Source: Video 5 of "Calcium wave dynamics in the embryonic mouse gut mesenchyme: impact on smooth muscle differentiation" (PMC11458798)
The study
The authors image calcium activity in the developing mouse intestine, use drugs to test what it depends on, and ask how it relates to smooth muscle differentiation.

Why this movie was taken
It is one of a series of drug tests on E12.5 midgut. The dissected gut, from an embryo expressing the calcium sensor GCaMP6f in the mesenchyme (grey, brighter when calcium rises), is held in agarose under culture medium at about 36.5 °C. Enoxolone, a gap-junction blocker, is added to the dish at 33 µM during imaging. The file opens with a title card; the gut is shown in a single panel, with the drug condition printed at the top and a min:sec clock at bottom left, reading 13:18 in the last frame. Whether the clock starts before or at drug addition is not stated. The methods give confocal imaging at 2 Hz, though some videos used a spinning disk microscope. Scale bar 50 µm.

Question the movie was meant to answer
Does blocking gap junctions change calcium activity in the E12.5 midgut mesenchyme, and if so, how and when?

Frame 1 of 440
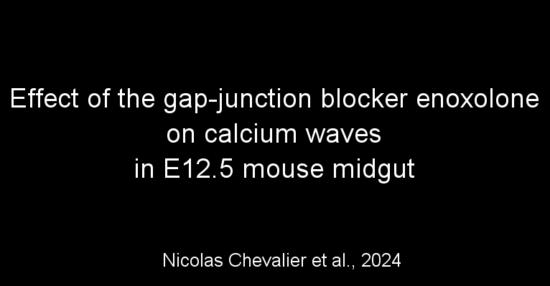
The E12.5 mouse midgut is a simple tube: an inner epithelium wrapped in mesenchyme, whose cells give rise to smooth muscle, with the circular layer only beginning to differentiate around this age. Enteric neural crest cells are also colonising the wall, but GCaMP6f is expressed in the mesenchyme, so the signal should report calcium in muscle precursors and their neighbours.

In many young smooth muscle tissues, a cell's cytosolic calcium rises through voltage-gated channels or release from internal stores. Gap junctions, channels built of connexins, can pass depolarising current or small messengers such as IP3 to the next cell, turning one cell's event into a travelling wave. Released ATP acting on neighbours' receptors could do the same without junctions.

Enoxolone (18β-glycyrrhetinic acid) tests between these routes. If coupling carries the waves, they should shrink, fragment into unsynchronised single-cell flashes, or stop; if cells signal by another route, waves should persist. The drug is not perfectly selective, so a global loss of calcium activity could also reflect effects on excitability or calcium entry.

The tissue's state is still unknown: this frame is only the title card, which names calcium waves as the activity under test but shows no gut or baseline.

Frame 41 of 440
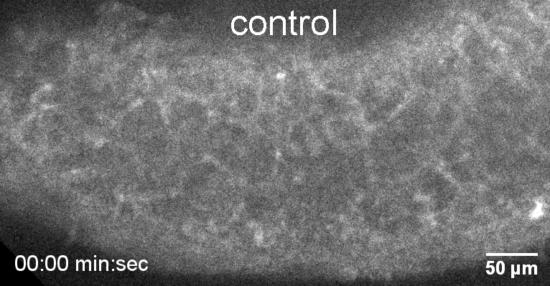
The mesenchyme appears for the first time here, undrugged: the frame is labelled control at 00:00, so the clock starts before enoxolone acts and the gut will serve as its own baseline. At this instant, most cells share a low, fairly even GCaMP6f signal, with no broad front of raised calcium crossing the wall. That fits a tissue caught between waves, but one frame cannot show whether waves occur or how often.

Brighter strands form a loose mesh around darker patches. They could be mesenchymal cells with more sensor or slightly higher calcium, or cells packed around vessels or the neural crest network; this image cannot separate these.

A few isolated spots are much brighter, notably one near the lower edge of the gut. Each could be a single cell in a calcium transient, a strong expresser, or a damaged cell with persistently high calcium. A transient should fade within seconds, and a damaged cell should stay bright even under the drug.

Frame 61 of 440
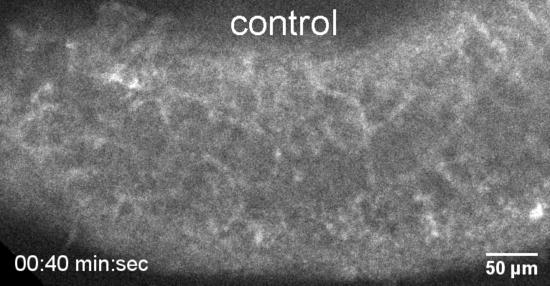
Undrugged mesenchymal cells are firing brief, local calcium transients at scattered sites, while most of the tissue stays at rest. The bright cell near the upper margin at 00:00 has dimmed by 00:06, so it was in a transient. A branched cell near the lower margin then lights up by 00:20, is still raised at 00:26 and has largely faded by 00:34. By 00:40 a patch about 30 µm long flares near the opposite margin: either one elongated cell or a few neighbours rising together, as coupling or a shared signal could produce.

Each event stays local, and no broad wave is seen, though a fast one could pass between the moments examined. Brief release from internal stores or bursts of calcium entry could both give such flashes.

The mesh keeps its pattern, so it probably reflects tissue structure or sensor level. The brightest spot near the lower edge also persists, which favours a strong expresser or damaged cell.

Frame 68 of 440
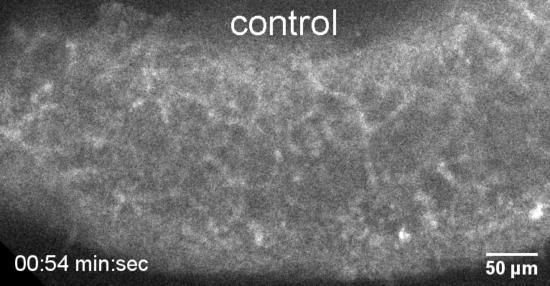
Undrugged mesenchymal cells keep firing local calcium transients at new sites. The patch that flared at 00:40 is already dimming at 00:42 and back near rest by 00:44, so its cell or cells clear the calcium within about 4 s, faster than the branched cell seen earlier. As it fades, a second patch near the same margin, roughly 120 µm away, peaks at 00:42 and is gone by 00:48. A small spot near that margin brightens around 00:50 and fades, and a compact cell near the opposite margin lights up abruptly at 00:54.

No raised calcium bridges these sites, so they look like independent firings, although a front lasting under 2 s, or one outside the focal plane, could be missed. Each cell is probably releasing stored calcium or admitting a burst through membrane channels, then pumping it out or back into stores. Since this activity is already fragmented, sparse single-cell flashes under enoxolone would not by themselves show uncoupling.

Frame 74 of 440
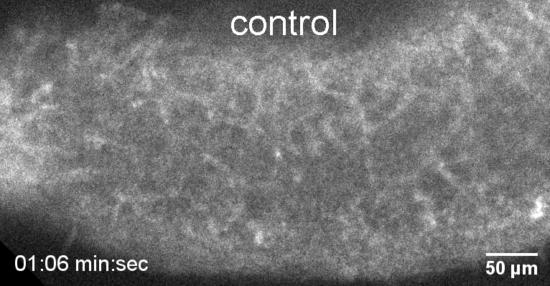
The undrugged mesenchyme now raises calcium in many neighbouring cells together, the first sign of a coordinated event. At one end of the imaged segment, a diffuse GCaMP6f rise begins faintly around 01:02, strengthens at 01:04, and by 01:06 spans roughly 100 µm across the gut wall and about 50 µm along it. The strands there hold their positions, so a focus shift is unlikely. This is probably a wave entering from outside the field, carried by junctional current or IP3, or by released ATP; whether it travels on is not yet shown.

Single cells also keep firing. The compact cell lit at 00:54 fades by 00:58, while one mid-gut cell rises then, stays high through 01:02 and is nearly at rest by 01:04, without recruiting neighbours.

My earlier view of the baseline as merely fragmented was incomplete: enoxolone can now be judged on whether it removes these broad events while sparing single-cell flashes.

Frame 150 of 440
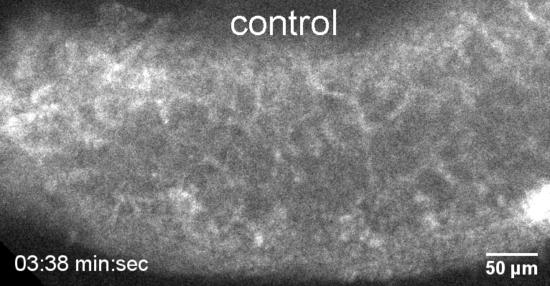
Undrugged mesenchyme completes one calcium wave, rests for about two minutes and then starts another from the same end. The first runs roughly 165 µm along the upper margin by 01:16, at about 15 µm/s, then dies and clears by 01:26. The second appears faintly around 03:22 and creeps at first: its bright front covers about 180 µm along the upper margin by 03:38, averaging 10-15 µm/s. The strands keep their places as they brighten, supporting a travelling wave over movement. That pace suits cell-to-cell relay by junctional current, IP3 or released ATP.

Between the waves, local firing continues. A star-shaped group about 50 µm across bursts near the lower margin at 02:04 and fades within about 8 s. One compact cell there flashes at 01:32, 01:50, 02:02 and 02:20, so single cells can fire repeatedly without a wave. A cluster peaks at 03:20, and another patch lights up at 03:34 well ahead of the front.

The bright site at the lower edge surges at 01:50-02:06 and again from 03:36. Calling it a static bright cell was too simple: it, or its neighbours, can fire, through activity or injury.

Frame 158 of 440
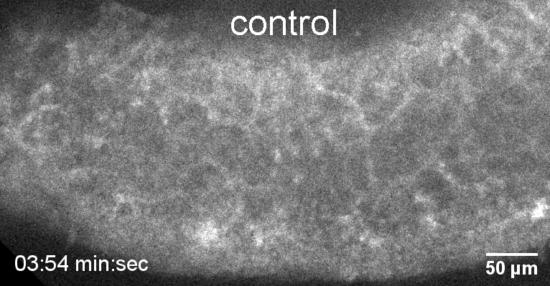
Undrugged mesenchyme recruits more than half of the imaged segment into one calcium wave, which then stalls and resets. Raised calcium crosses the wall by 03:40, and by 03:44 the front near the lower margin has advanced another 80 µm or so, about 20 µm/s. It then slows sharply, creeping only a few tens of micrometres and reaching about 320 µm along the lower margin and 340 µm along the upper by 03:50, while most cells beyond stay at rest. Near-uniform brightness behind a steep edge suggests that each recruited cell fires regeneratively, rather than messenger simply diffusing from one source. The stall could reflect refractory, less excitable or poorly coupled cells ahead; these frames cannot choose.

Calcium falls faster at the end recruited first, with most cells near rest by 03:54 as pumps presumably clear it. One cluster near the lower margin stays raised. The patch I thought might be independent was already lit about 6 s before the front reached that margin and merged with it at 03:40, which favours a second focus over a leading edge.

The separate surge near the lower edge shrinks to its small bright core by 03:46, favouring a reversible transient over cell rupture.

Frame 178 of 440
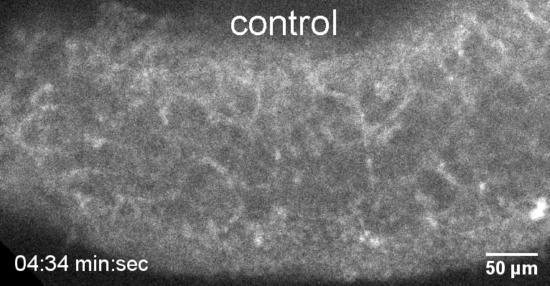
The undrugged mesenchyme has returned to rest between waves, and its cells again fire singly. The last cluster left raised by the wave clears by 04:00, and no new front appears over the next half minute. Nor does a front enter the part of the segment where the wave stalled, so the block was not just a delay in its recruitment.

Single cells differ in how long they hold calcium. A thin cell in mid-gut is bright at 04:08 and mostly dim by 04:14, while a compact cell near the lower margin rises from 04:02, peaks around 04:16 and returns to rest only by 04:32, about 30 s in all. Slower clearance or repeated release could explain the longer event. By 04:34 short processes at a branch point of the mesh brighten together.

The earlier flashes ignite no neighbours, so a local rise alone is not enough to launch a wave; recruitment may need several cells firing together or better-coupled, more excitable neighbours.

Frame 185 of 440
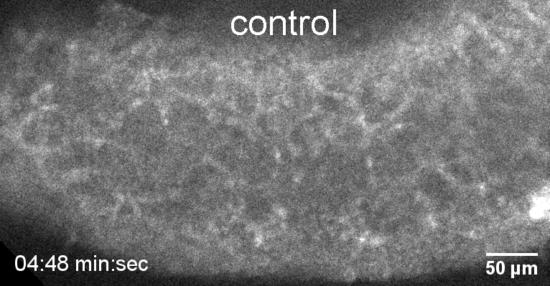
Undrugged mesenchyme now fires a compact, probably multicellular calcium burst that fails to become a wave. The processes that brightened at the branch point at 04:34 mark its start: by 04:36 a lobed patch about 45 µm across is on in the same place. By 04:38 it has grown only about 10 µm, mostly deeper into the wall, then it stops spreading, dims in place through 04:44 and is almost back to rest by 04:48. The fast rise and roughly 10 s decay suggest sudden release or entry followed by slower pumping, with neighbours linked by junctions or by a shared signal such as ATP.

This weakens my suggestion that several cells firing together might be enough to launch a wave. The surrounding cells may be poorly coupled, less excitable or refractory. The burst lies just beyond where the bright front of the earlier wave stalled, so cells there can raise calcium.

The bright spot near the lower edge begins another surge by 04:48, supporting recurrent calcium activity there, although injury remains possible.

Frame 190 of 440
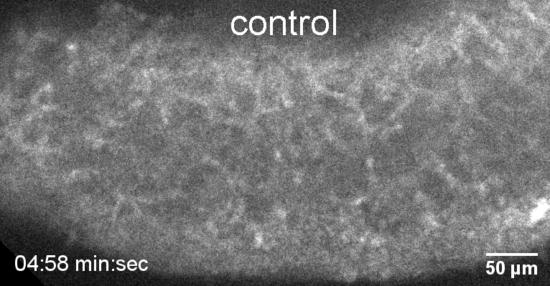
Undrugged mesenchymal cells around the persistently bright site now join its third surge of the control period, then recover without launching a broad wave. Raised calcium spreads from about 20 µm across at 04:48 to at least 45 µm along the lower margin by 04:52, cut off by the field edge. That spread is slower than the earlier wave. By 04:56 the outer part breaks into separate bright patches, and by 04:58 it is mostly dim around a still-bright core.

Recovery in the surroundings argues for reversible activation of neighbours, not spreading cell death. The core may repeatedly pass current or IP3 through junctions, or release ATP. A damaged core cell could also release ATP, so injury remains possible, and saturation hides calcium changes within it. If enoxolone spares the core but abolishes these halos, that would favour junctional spread.

Elsewhere, a small ring-shaped cell near the lower margin brightens at 04:50 and fades by 04:54; its dark centre is probably the nucleus, consistent with a cytosolic sensor.

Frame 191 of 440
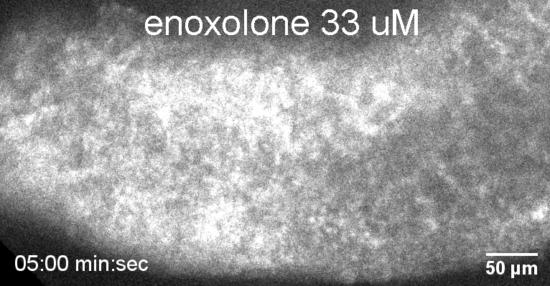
Mesenchymal cells across roughly three-quarters of the segment are in a high-calcium state in the first frame labelled enoxolone, the widest activation so far. GCaMP6f is raised for about 450 µm along the upper margin and 400 µm along the lower, while cells at the far end stay near rest. That contrast, with the tissue landmarks within a few micrometres of their earlier places, argues against a brightness change across the whole image.

If the clock is continuous, this took 2 s, far too fast for the roughly 20 µm/s front seen earlier. Recording was probably interrupted to add the drug, so a wave could have spread unseen; otherwise many cells rose nearly together. Adding liquid may have disturbed the gut and released ATP, or enoxolone may directly drive calcium entry or release.

Gap-junction block is not yet evident, and the drug may still be diffusing through agarose and tissue. Recovery within 10-20 s would suggest a transient wave; a lasting rise would favour a drug effect.

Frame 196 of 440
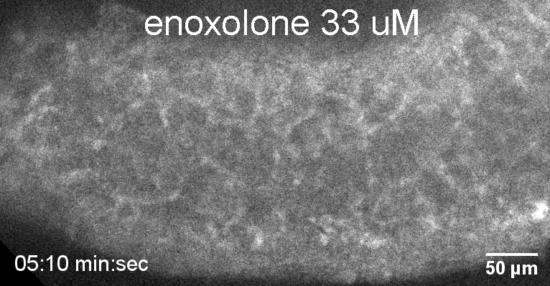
Mesenchymal cells clear the broad calcium rise within about 10 s, so this was a transient and not a lasting drug-driven load. GCaMP6f falls across the activated region from 05:02 and is near rest by 05:10, similar to recovery after the control wave, so pumps and stores appear to be working.

Recovery is staggered: cells at the end where earlier waves arose dim first, while a patch along the upper margin near the activated region's boundary stays raised through 05:08. Meanwhile the boundary creeps about 20 µm further along the upper margin and then stops. Both suggest the tail of a wave that travelled from that end during an unrecorded gap, making near-simultaneous activation by the drug or by adding it less likely. The far end is barely raised.

Single-cell firing also continues: a small mid-gut cell and a cluster of spots near the lower margin flash at 05:08 and fade by 05:10. Neither recovery nor these flashes demonstrates junction block; the test is whether another wave can start.

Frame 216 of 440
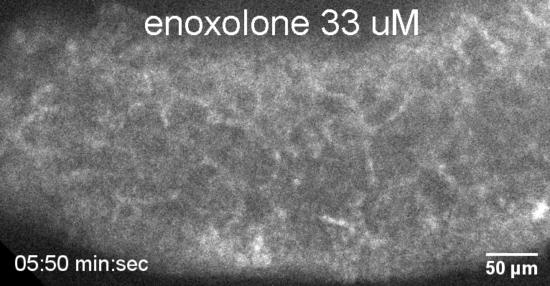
Mesenchymal cells still fire locally and also pass a weak, narrow calcium wave along one margin within the first minute of the enoxolone-labelled recording. A cluster near the lower margin flares at 05:20, with a bright core about 30 µm wide inside a dimmer rim. The rim recovers by 05:28, leaving one slender cell about 30 µm long that fades only slowly and is still raised at 05:50. At 30 s so far it matches the longest control flash, perhaps through repeated release or slow clearance; one cell cannot establish a drug effect.

From about 05:32 calcium rises faintly in a strip along the lower margin, on the side nearer the end where earlier waves entered. Its brightest part then moves away from that end, from roughly 125 µm to 250 µm along the margin by 05:52, about 6 µm/s. It never spreads across the wall. Neighbouring cells there can therefore still recruit one another, by remaining junctions or a shared signal such as ATP, but more slowly and over a thinner sheet than in the control waves. A partly refractory tissue soon after the 05:00 wave could do this as well as the drug.

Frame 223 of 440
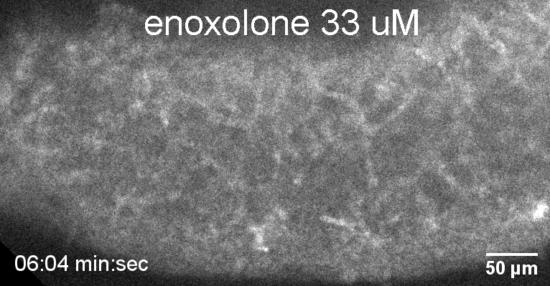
Mesenchymal cells under enoxolone let the narrow marginal wave die out: GCaMP6f at its leading patch falls from 05:52 and is near rest by 05:56, with no cells lit further along the margin. One spot in that patch stays faintly raised, and from 06:02 to 06:04 a branched cell about 25 µm long lights up sharply there, with its neighbours at rest. Calcium release or entry still works in single cells, but waves and bursts also failed to spread in control, so this does not yet show uncoupling.

The slender cell nearby is still raised at 06:04, about 44 s after its cluster flared and longer than the roughly 30 s of the longest control flash followed here. Its signal now continues along a thin line, nearly 60 µm in all, either the rest of the same cell or an adjoining one. Slow clearance, repeated release or a drug effect could explain this. The persistently bright site swells only slightly at 06:00, with no wide halo.

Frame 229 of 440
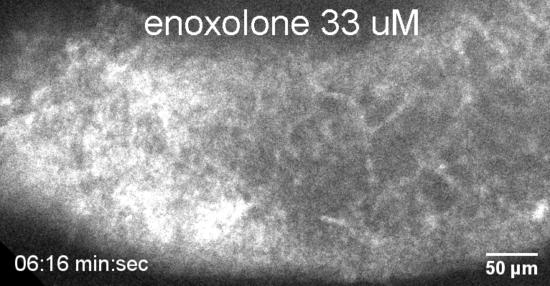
Mesenchymal cells launch another broad calcium wave more than a minute into the enoxolone-labelled recording, from the same end of the segment as the control waves. Raised GCaMP6f is just detectable there at 06:08, clear by 06:10, and by 06:16 spans the wall and reaches about 250 µm along the upper margin and 280 µm along the lower. The front averages roughly 30 µm/s from 06:10, at least as fast as the control waves, with the largest gain between 06:12 and 06:14.

The drug has therefore not yet stopped initiation or relay. Either it has not blocked enough junctions, or another route such as released ATP can carry waves. The gap since the 05:00 wave is only about 70 s, half the 140 s between the two control waves, so the tissue may be firing more readily; one interval cannot show that.

The front is reaching the patch that rose around 05:50 and recruits it within about 25 s of its last rise, so any refractory period there is shorter than that. The slender cell nearby remains raised at 06:16, unusually long.

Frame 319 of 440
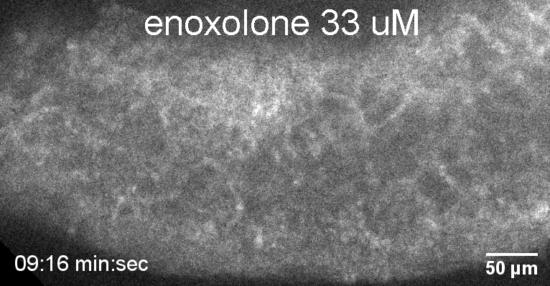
Mesenchymal cells now generate calcium waves more often than in control, yet each successive wave is weaker. The 06:16 wave runs on, reaching the far third of the segment by about 06:30, helped by cells along the lower margin that ignite ahead of its front at 06:18-06:22. New waves then enter from the same end at about 06:44, 07:24, 08:10 and 08:58, only 35-50 s apart. At one upper-wall site, the peak GCaMP6f rise falls stepwise from about 65% over rest to 48, 42, 32 and 27%; the control wave there reached 68%. Travel also slows, from about 30 µm/s to 12-18 µm/s. The 09:00 wave is at mid-segment near the upper margin at 09:16.

Separate patches also fire near the far lower margin, notably at 07:44, before the main front arrives. More frequent starts with feebler relay could mean that enoxolone first excites the cells, then progressively uncouples them. Firing so often could itself leave stores or channels incompletely recovered.

Single cells still fire: a mid-gut cell is lit from 08:46 to 08:56. The slender cell has faded by about 07:20, after nearly two minutes.

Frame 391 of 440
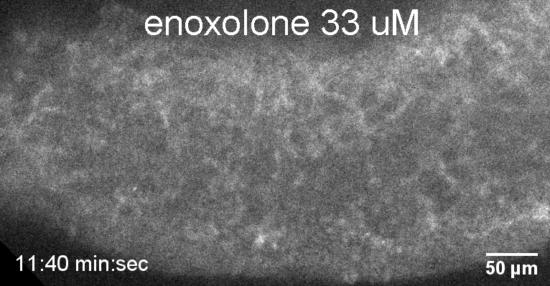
Mesenchymal cells keep producing broad calcium rises for nearly seven minutes under enoxolone, but these are weak, slow and no longer keep one direction. The 09:16 patch is not the end of its wave: calcium spreads along the upper margin to the far end by 09:24 and then into the lower wall there by 09:32. At 09:36-09:44 a fresh rise fills the lower wall nearer the entry end, either a returning wave or a new focus.

From 10:12 a faint crescent moves inward from the usual end at about 6 µm/s, while another rise, along the far upper margin, moves toward it. From 10:52 to 11:20 a rise starting at the far end travels back toward the usual entry side, the reverse of the control waves. A patch in the entry half follows at 11:24-11:36. Most now peak only about 10-25% over rest.

Several competing foci with slow, short relay are what partial uncoupling should give, since the usual starting zone would no longer drive its neighbours. Reduced excitability or depleted stores could also weaken each step. Single cells still fire, including one near the lower margin at 10:30, so the drug has not silenced them.

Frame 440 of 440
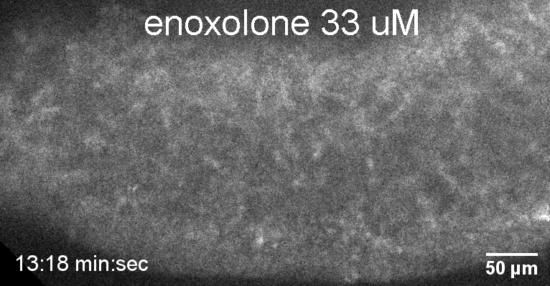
Mesenchymal cells end the recording more than eight minutes into enoxolone with calcium waves almost extinguished. A very faint rise of about 6-7% over rest shifts slowly through the upper wall from 12:04 to 12:20, and a patch about 100 µm wide at the far upper margin rises to about 15% at 12:58-13:10 and subsides without crossing the segment. A spot in the upper wall brightens at 12:58, a short cell flashes at 13:08, and a spot near the lower margin peaks at 13:12. The persistently bright site stays lit, without a wide halo.

Resting GCaMP6f has fallen by only about 10-15% since the start, so bleaching alone does not explain wave peaks dropping about tenfold. The order is now clear: strong waves, then frequent but weakening ones, then disordered patches, then near silence. Slow drug entry with progressive uncoupling would explain it, sparing single-cell firing. In artery endothelium the same compound suppressed IP3-evoked calcium release rather than junctional spread (PMC9328419), so a direct effect on calcium release is a real alternative. Without washout or a vehicle control, the movie supports suppression of waves but cannot prove that junctions carry them.

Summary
E12.5 gut mesenchyme shows two kinds of calcium activity. Single cells or small groups fire locally, mostly for seconds, and cells also relay broad waves. In five control minutes two waves entered from one end, about 140 s apart: the first covered about 165 µm by 01:16, and the second, reaching about 20 µm/s, stalled near 340 µm around 03:50. Calcium entry or release probably excites each cell in turn, with pumps resetting it. In the companion nifedipine movie waves shrink to a fraction of their control size, pointing to L-type channel entry as a main source.

Enoxolone changes this in stages. At the first drug label (05:00) about three-quarters of the segment was raised, probably a wave caught after an unrecorded gap. A narrow marginal wave followed at 05:32-05:52, then waves entered at about 06:08, 06:44, 07:24, 08:10 and 08:58. From about 09:30 the rises became faint, slow and disordered, some travelling in reverse, and by 12:00-13:18 only traces and single-cell flashes remained.

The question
Yes, calcium activity changes under enoxolone, in two phases. First, for about four minutes, waves come more often (35-50 s apart against 140 s) and some reach further (compare frames 151-158 with 191, 229-234 and 251). Each is weaker than the last: the peak at one upper-wall site falls from about 65% over rest at 06:18 to 27% at 09:06 and 7% by 12:08. Second, coordination breaks up (frames 327-377) and waves nearly stop (frames 391-440). This matches the authors' own description of excitation followed by extinction after about 10 min. Persisting single-cell flashes fit uncoupling better than a general loss of activity. It is not proof: there is one gut and no washout or vehicle control, the same compound suppressed IP3-evoked calcium release in artery endothelium (PMC9328419), and frequent firing could deplete the cells. Bleaching is too small to explain it. The early speeding-up is also uncertain, because other E12.5 control guts in this series fire every 15-60 s; this gut may simply have been slow at first.

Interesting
First, a gap-junction blocker seems to speed up wave starts before ending them. Mild uncoupling might free a pacemaking group from the electrical load of its resting neighbours, or adding the drug might stretch or otherwise excite the tissue. I am confident of the timing, not the cause. Vehicle addition, washout and a second blocker would test it; in chick hindgut organoids, even 100 µM of this compound did not detectably change the contraction rhythm (PMC12373395).

Second, wave direction is lost late. Until about 09:00 the broad waves entered from the same end; later, rises begin at the far end or mid-wall and travel back. This suggests that one zone normally leads because its waves reach the others first, and that weaker relay unmasks other foci. I am fairly sure of the pattern. Whole-gut imaging with connexin staining would map the leading zone.

Third, the lower-edge site surged around 01:57, 03:40 and 04:52, recruiting neighbours, but made no comparable surge after about 06:00, although nearby cells still fired as a patch at 07:44. Its core also dimmed. It could be a pacemaker-like focus or an injured cell leaking ATP. Recurrence is clear and identity is not; a purinergic blocker and a viability dye would help.

